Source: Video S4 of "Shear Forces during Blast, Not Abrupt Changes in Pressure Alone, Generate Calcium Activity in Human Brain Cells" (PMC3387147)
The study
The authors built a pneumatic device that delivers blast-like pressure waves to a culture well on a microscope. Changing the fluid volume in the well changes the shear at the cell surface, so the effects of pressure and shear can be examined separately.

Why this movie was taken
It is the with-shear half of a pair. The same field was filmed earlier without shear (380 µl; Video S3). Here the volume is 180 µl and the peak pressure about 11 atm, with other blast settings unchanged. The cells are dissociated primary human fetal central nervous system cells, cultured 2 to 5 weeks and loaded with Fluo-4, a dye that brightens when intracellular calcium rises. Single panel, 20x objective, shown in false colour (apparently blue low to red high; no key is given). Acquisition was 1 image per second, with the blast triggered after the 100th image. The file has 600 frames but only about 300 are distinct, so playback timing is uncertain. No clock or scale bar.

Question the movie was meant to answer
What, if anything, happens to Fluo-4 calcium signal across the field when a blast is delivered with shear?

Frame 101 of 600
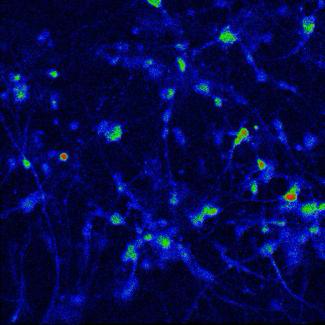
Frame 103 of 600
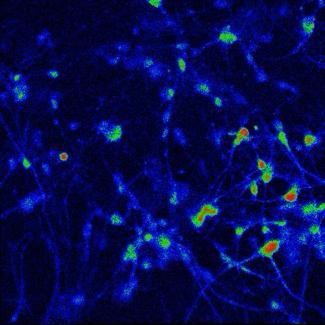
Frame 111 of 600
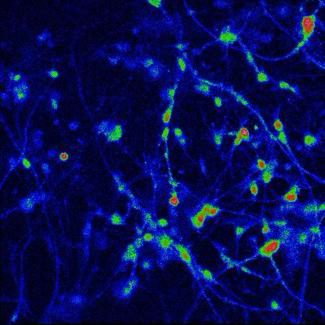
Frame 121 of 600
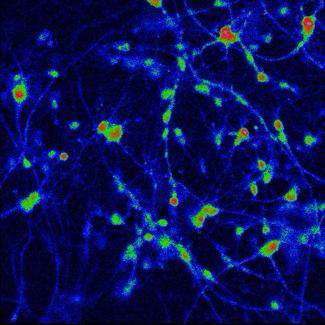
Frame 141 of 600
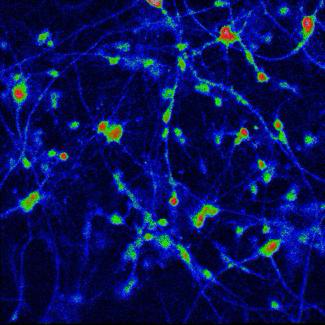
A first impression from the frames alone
Cells that light together at the blast recover on very different time courses. All three are already very bright at frame 101, so they probably share the most direct mechanical trigger. The larger right-edge cell is mostly cleared by about frame 171, whereas the spindle-shaped cell stays near maximal past frame 300 and falls only gradually. One hit therefore seems to give either a short release-like transient or a long overload that still reverses. Transient membrane damage with slow resealing in the persistent cells is a guess; weak extrusion is the alternative.

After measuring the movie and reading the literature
One blast-lit cell recovers far more slowly
Of five cells whose calcium signal jumped within one second of a blast with shear, four were half recovered within about a minute, but one took about four minutes although it had started and peaked at almost the same level as the second fastest of them.

Untested first: no impermeant dye, cell-type marker, calcium-free medium or blocker is present, so this movie cannot say why any cell recovers slowly, and there is no second with-shear cell movie in which to repeat it.

What is seen is narrower than the reader's claim. Of 40 bright responding regions, five reach half of their rise in the first frame after the blast. Four of these are half recovered in 29-59 s; one, the spindle cell, takes 244 s and is the only one of 40 above 130 s. The spindle and right-edge cells make a clean pair: same baseline (0.97), same onset frame, peaks 3.0 and 2.9, yet they cross the same level at frames 371 and 138. Raw colour counts agree. The same field without shear shows nothing: 0 of 40 regions reach half their rise. Clipping, drift and display do not explain the pair; dye saturation could lengthen its early phase but not a 300 s decline.

The second 'persistent' cell is weaker. The upper pair cell has a half-time of 51-60 s by three measures and 177 s only in the smallest region. It is slow in its tail, re-brightening at 240-266 and dropping within about 8 frames near 424-430. The spindle itself is at about two thirds of its rise by frame 300, not near maximal.

The interpretation fails as stated. Half-times form a continuum (median 71 s), with one outlier, not a short and a long class. A first-frame rise does not mark a direct hit, because more cells follow in the next frame. I also tested whether first responders are more variable than cells lit later: p=0.019, but 0.57 once the spindle is removed. A slow-resealing tear remains possible for the spindle, yet it shows no dye loss, and the source found dye entry in only about two cells per 2,000, no more with shear than without.

The source paper prints this movie's frames, the field mean and two cells whose decays converge; it does not compare recovery. The same group later showed broad decay times that differ between astrocytes and neurons in this system, and another group described persistent and transient rises within one mechanically started astrocyte wave. Ordinary differences between cells are therefore the likeliest account (about 70%). New here is one well-matched pair and one cell with an odd late step: an example, not a finding.

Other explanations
1. Sublethal tear with slow resealing in the persistent cell(s), about 12%. Untested: no dye in the movie. For: one-frame rise; the authors say small transient permeabilisation may be below their detection; upper cell ends below baseline, as dye loss could give, but it was already drifting down before the blast. Against: 4 of 5 first-frame ROIs half-recover within about a minute; the spindle ends slightly above baseline, so shows no dye loss; calcein entry was rare and not different with and without shear (2.33 v 1.50 cells per about 2,000); re-rise and late step in the upper cell do not look like gradual resealing (inference).
2. Prolonged receptor- or voltage-driven entry, or weak extrusion, specific to these cells, about 12%. For: upper cell re-rise and step-like end while its neighbour stays flat. Against: one cell for each pattern, no drugs; overlaps with the best explanation.
3. Artefact (dye load, size, saturation, focus, drift, display), about 6%. Against: baseline and peak matched; no pixel at the top of the map (max 3.48 and 3.15 of 4); a constant bright dot stays level; order unchanged with raw colours. For: amplitude correlates modestly with half-time (rho 0.42, p 0.001); dye saturation, which clipping tests do not exclude, could lengthen the early part; the upper cell's half-time depends on ROI (51 to 177 s).

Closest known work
Nearest: PMC4861979 (opened). Same group, device and human fetal CNS culture; per-cell decay times after blast with shear, exponentially distributed, tau 34.0 s astrocytes and 10.8 s neurons, with different plateaus. Left as new: only one pair in one movie matched for onset frame, baseline and peak yet differing about 7-fold in half-decay, and one cell with a late step; no general result.
PMC5640625 (opened): mechanically poked astrocytes; persistent (over 120 s, proximal) and transient (distal) calcium rises in one wave. Same: long and short recovery from one stimulus. Differs: sorted by distance and mechanism; here long and short are found in the same first frame.
PMC7928400 (passages): laser shockwave, recovery within 30 s, said to differ by cell type.
PMC8998891 (passages): cell-to-cell differences in calcium restoration, after glutamate.
PMC5864927 (passages): shear on astrocytes, uneven onset not recovery.
PMC3387147 (source, opened).
Seen as abstracts only: PMC7247012, PMC11232372, PMC13162088.

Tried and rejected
Two recovery classes: continuum with one outlier. Wider spread in first responders: rests on the spindle. Prediction by baseline (rho 0.23, p 0.09), onset (rho 0.12) or x position (rho -0.10): not supported; amplitude weakly (rho 0.42). Trigger unique to the three named cells: rejected, (252,189) and (314,229) also reach half-rise at 101 and 3 more at 102, so at 1 Hz direct hit and fast recruitment cannot be separated. Upper cell as a second clearly persistent cell: only in its late tail. Global splice at 424-430: rejected, local; but drops of similar or larger size appear at two other, dim ROIs at other times, so the step is not unique. Apparent slow rise of the spindle in unregistered S3 (0.94 to 1.14): that movie drifts by up to about 3.6 px; after registration its 100 s post-blast change is 0.04.

